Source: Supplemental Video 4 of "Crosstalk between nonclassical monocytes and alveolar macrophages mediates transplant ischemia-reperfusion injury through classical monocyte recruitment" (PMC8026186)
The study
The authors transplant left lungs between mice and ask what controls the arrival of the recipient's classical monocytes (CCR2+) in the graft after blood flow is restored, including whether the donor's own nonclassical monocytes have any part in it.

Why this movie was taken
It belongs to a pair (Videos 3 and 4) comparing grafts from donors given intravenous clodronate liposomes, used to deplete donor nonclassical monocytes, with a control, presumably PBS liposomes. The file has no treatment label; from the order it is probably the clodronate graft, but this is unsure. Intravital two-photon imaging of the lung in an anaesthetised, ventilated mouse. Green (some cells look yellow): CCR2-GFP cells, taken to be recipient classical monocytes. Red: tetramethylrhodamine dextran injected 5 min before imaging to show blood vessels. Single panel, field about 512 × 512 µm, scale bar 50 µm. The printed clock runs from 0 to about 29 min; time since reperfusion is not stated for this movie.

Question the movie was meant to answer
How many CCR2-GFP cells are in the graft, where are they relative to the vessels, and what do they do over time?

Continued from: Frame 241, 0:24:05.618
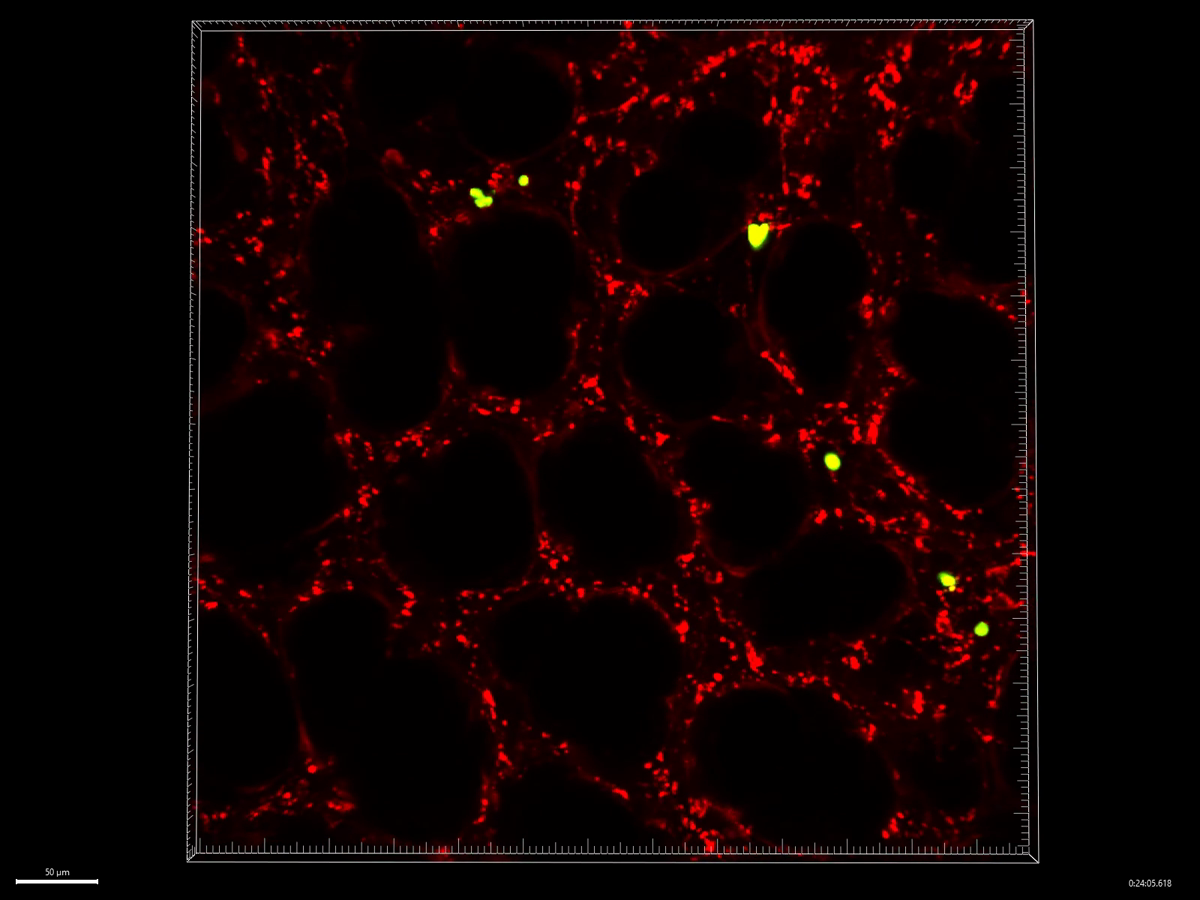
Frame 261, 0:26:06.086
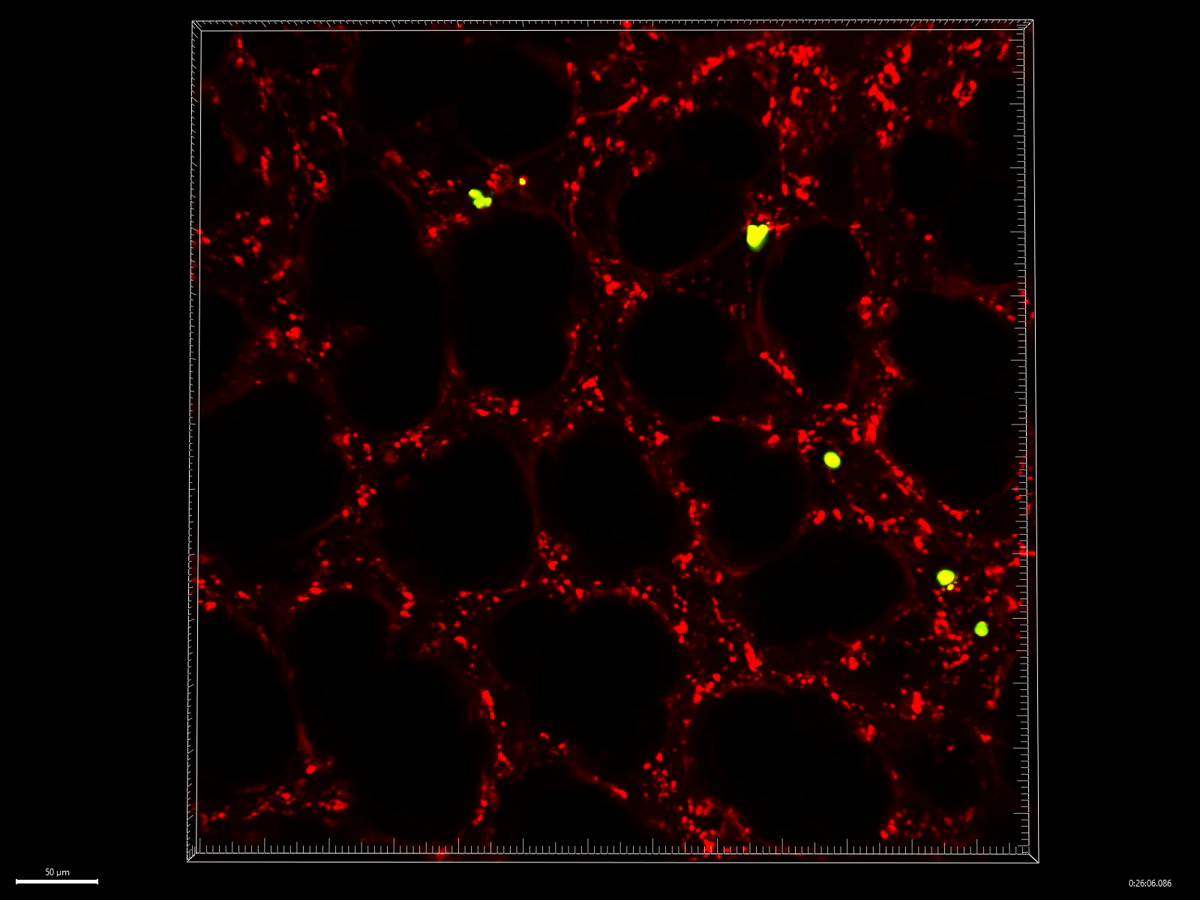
The graft keeps all its recipient monocytes in place for another two minutes: none arrives at a new site, and none crawls away. The rightmost CCR2-GFP cell stays within about 2 µm of its position, so its earlier displacement did not continue as sustained crawling. It still changes shape, lengthening, narrowing and partly rounding, as a tethered or lodged cell can.

Its neighbour nearer the lower right alveolus fills out within about 20 s from a narrow, irregular body to a fuller one with a small projection or satellite. Meanwhile the small monocyte near the lobed pair dwindles, loses its GFP by 25:05, then returns as a speck; a rounded body stays visible there in the dextran channel throughout, so it was not washed into the blood. Opposite changes at the two sites can come from cells at different depths in slightly moving tissue, and reshaping could add to them. Five clear bodies plus that speck remain, with no net recruitment.

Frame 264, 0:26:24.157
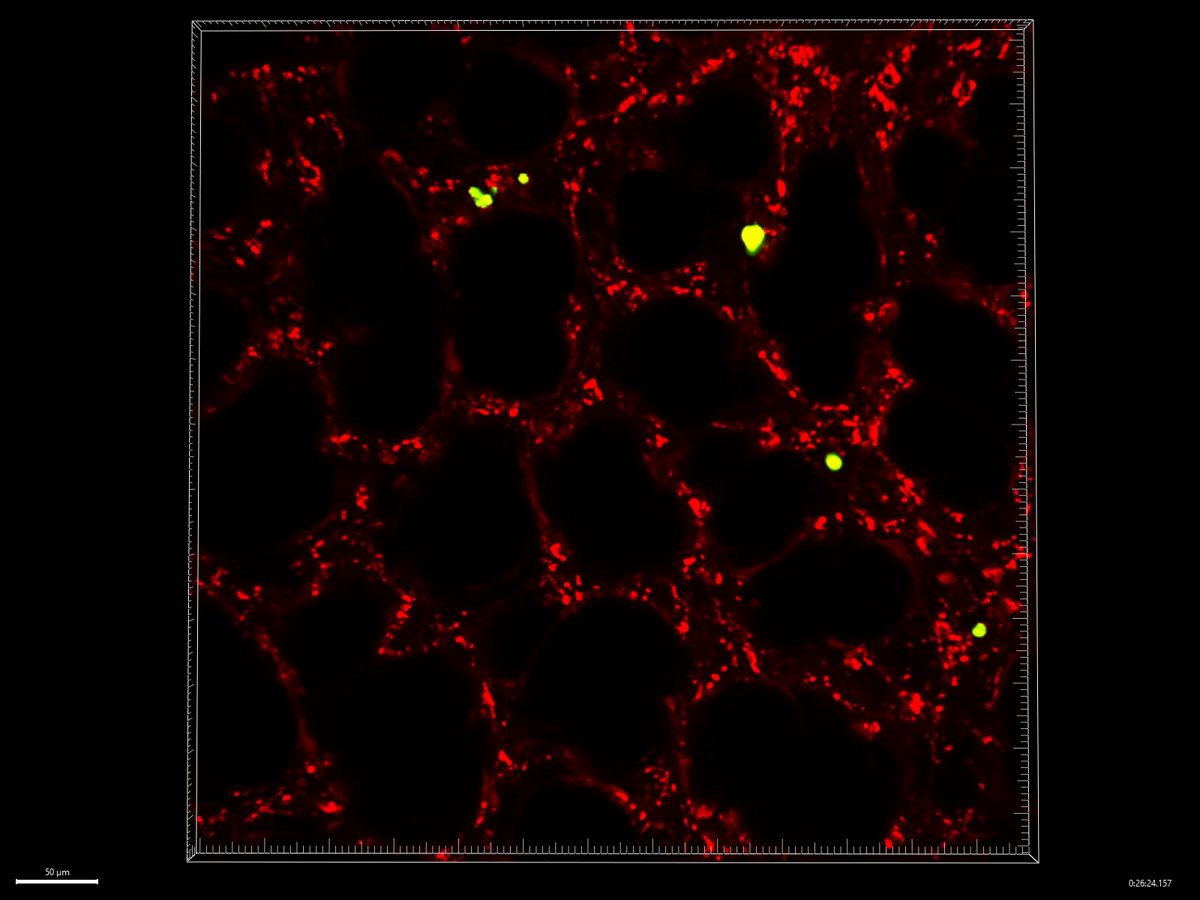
The lung itself moves here, and the recipient monocytes mostly stay held in it. The graft looks the same through 26:18. Then, between two consecutive samples about 20 s apart, several alveolar outlines change together: the airspace beside the large CCR2-GFP body extends along it, and septal dextran patches rearrange across the field. Such a widespread jump probably reflects a change in lung inflation or imaging depth.

In that same step, the monocyte beside the lower right alveolus loses its GFP, while the speck near the lobed pair becomes a small, clear cell again and the large body loses its notch. A dim body remains at the first cell's site in the dextran channel, and the tissue shift coincides, so loss from the imaged depth is far more likely than release into blood. Cells at different depths can enter and leave the imaged slice together. The remaining monocytes shift only about 1 to 3 µm, with no sign of crawling. The count of five bright bodies therefore shows no net recruitment or loss.

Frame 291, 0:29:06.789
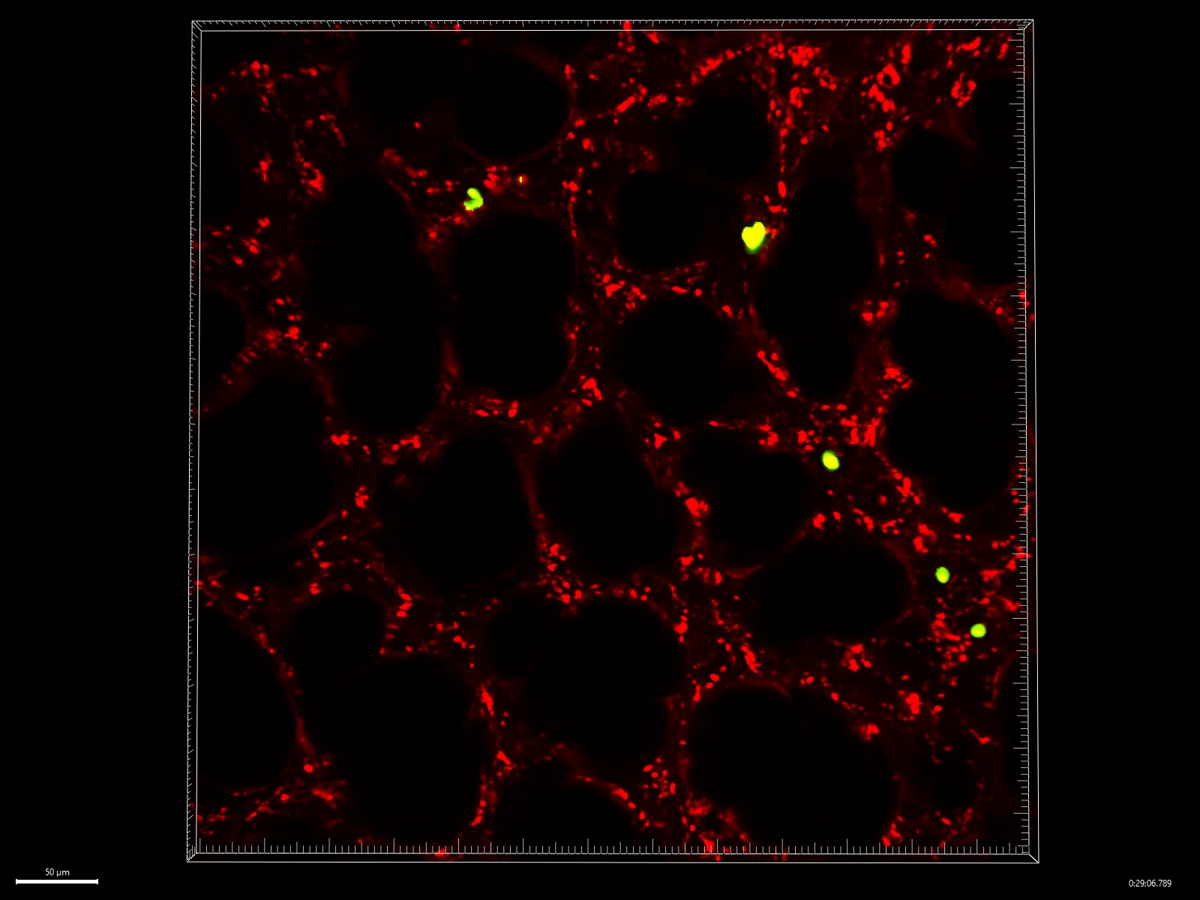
The graft ends the movie with the same small group of retained monocytes. The cell lost beside the lower right alveolus is back at about its old site by 26:42, first small, then fuller, and it stays. That supports loss from the imaged depth over release into blood. The small monocyte near the lobed pair loses its GFP again from about 27:24 to 28:06, is clear at 28:42 and a speck at 29:06; a dim body stays in place meanwhile, so this too is one held cell at the edge of detection.

The lobed pair folds into a curved body in place, and the large body regains its notch, so held cells keep reshaping. The other monocytes shift only about 2 µm and none crawls.

Five clear bodies plus a speck remain, against about eight bright bodies at the start when the pair is counted as one: no net recruitment in 29 minutes, and a decline partly due to cells moving out of the imaged depth. Sparse arrival would fit donor nonclassical monocytes helping to bring these cells in, but that needs comparison with the paired control. Patchy dextran leaves extravasation unresolved.

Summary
Recipient monocytes reach the transplanted lung in blood and can be held in its narrow septal capillaries by adhesion or by physical lodging. At 0:00 about eight bright CCR2-GFP bodies, with the touching pair as one, lay within septa or at alveolar margins, and most held their sites for over eight minutes, far longer than free capillary transit. One cell crawled slowly along an alveolar margin, about 30 µm in the first 12 minutes, in steps and pauses, then stopped. Between 8:26 and 12:26 the bright count fell from eight to five, and from 13:45 it mostly hovered between four and six. Most of these changes were not arrivals or departures: where GFP disappeared, a dim rounded body usually stayed in the dextran channel, and GFP often returned at the same spot, in step with shifts of the lung tissue such as the jump after 26:18. The clearest true exchange was between 9:26 and 9:44, when one monocyte left the septum and one appeared 30 µm away; that newcomer was gone by 12:26. The large body and the lobed pair persisted throughout, changing shape with little displacement. Five bodies and a speck remained at 29:06.

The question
Partly answered. The graft contained few CCR2-GFP bodies: about eight at 0:00 and 8:26, five at 16:22, and five plus a speck at 26:06 and 29:06. Most were held in place, one crawled slowly, and at least one probably left or changed place; there was no net recruitment. The fall in bright cells overstates real loss, because several cells stayed as dim bodies at the edge of the imaged depth. Their relation to vessels is unresolved, because patchy dextran outlines no lumen around them. The paired Video 3 differs clearly: its CCR2-GFP bodies roughly double, from about 20 to about 40, and its dextran fills a continuous capillary mesh. Sparse cells here would fit donor nonclassical monocytes promoting recruitment, if this is the clodronate graft. But neither file carries a treatment label, Video 3 has no clock or scale bar and is displayed differently, and each is one graft. The test needs matched display, replicate grafts and known times since reperfusion.

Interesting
1. Retention differed between cells: the large body and lobed pair stayed bright for 29 minutes, and a small cell near the pair stayed too, dim for long periods, while one single cell left within 20 s. Contact between monocytes, or a locally adhesive vessel, could stabilise arrest. Confidence is moderate for the persistence, low for the cause. Test with nuclear and endothelial labels, deeper repeated z-stacks, and integrin blockade.

2. One monocyte advanced about 30 µm in 12 minutes, averaging 2 to 3 µm/min with pauses, slower than the roughly 10 µm/min reported for patrolling monocytes in lung vessels (PMC5742122). This could be adhesion-limited crawling, squeezing through tight segments, or movement outside the vessel. Confidence is moderate for the movement, low for the mechanism. Test with faster volumetric imaging of labelled endothelium, with and without integrin or chemokine-receptor blockade.

3. Dextran signal stayed punctate at largely the same septal sites, unlike the filled capillaries of Video 3, which could mean poor perfusion or uptake by endothelium or phagocytes. The pattern is clear; its cause is uncertain, and autofluorescence, dye dose or display settings are possible. Test with pre-injection imaging, a second dextran in another colour, and endothelial and macrophage markers.

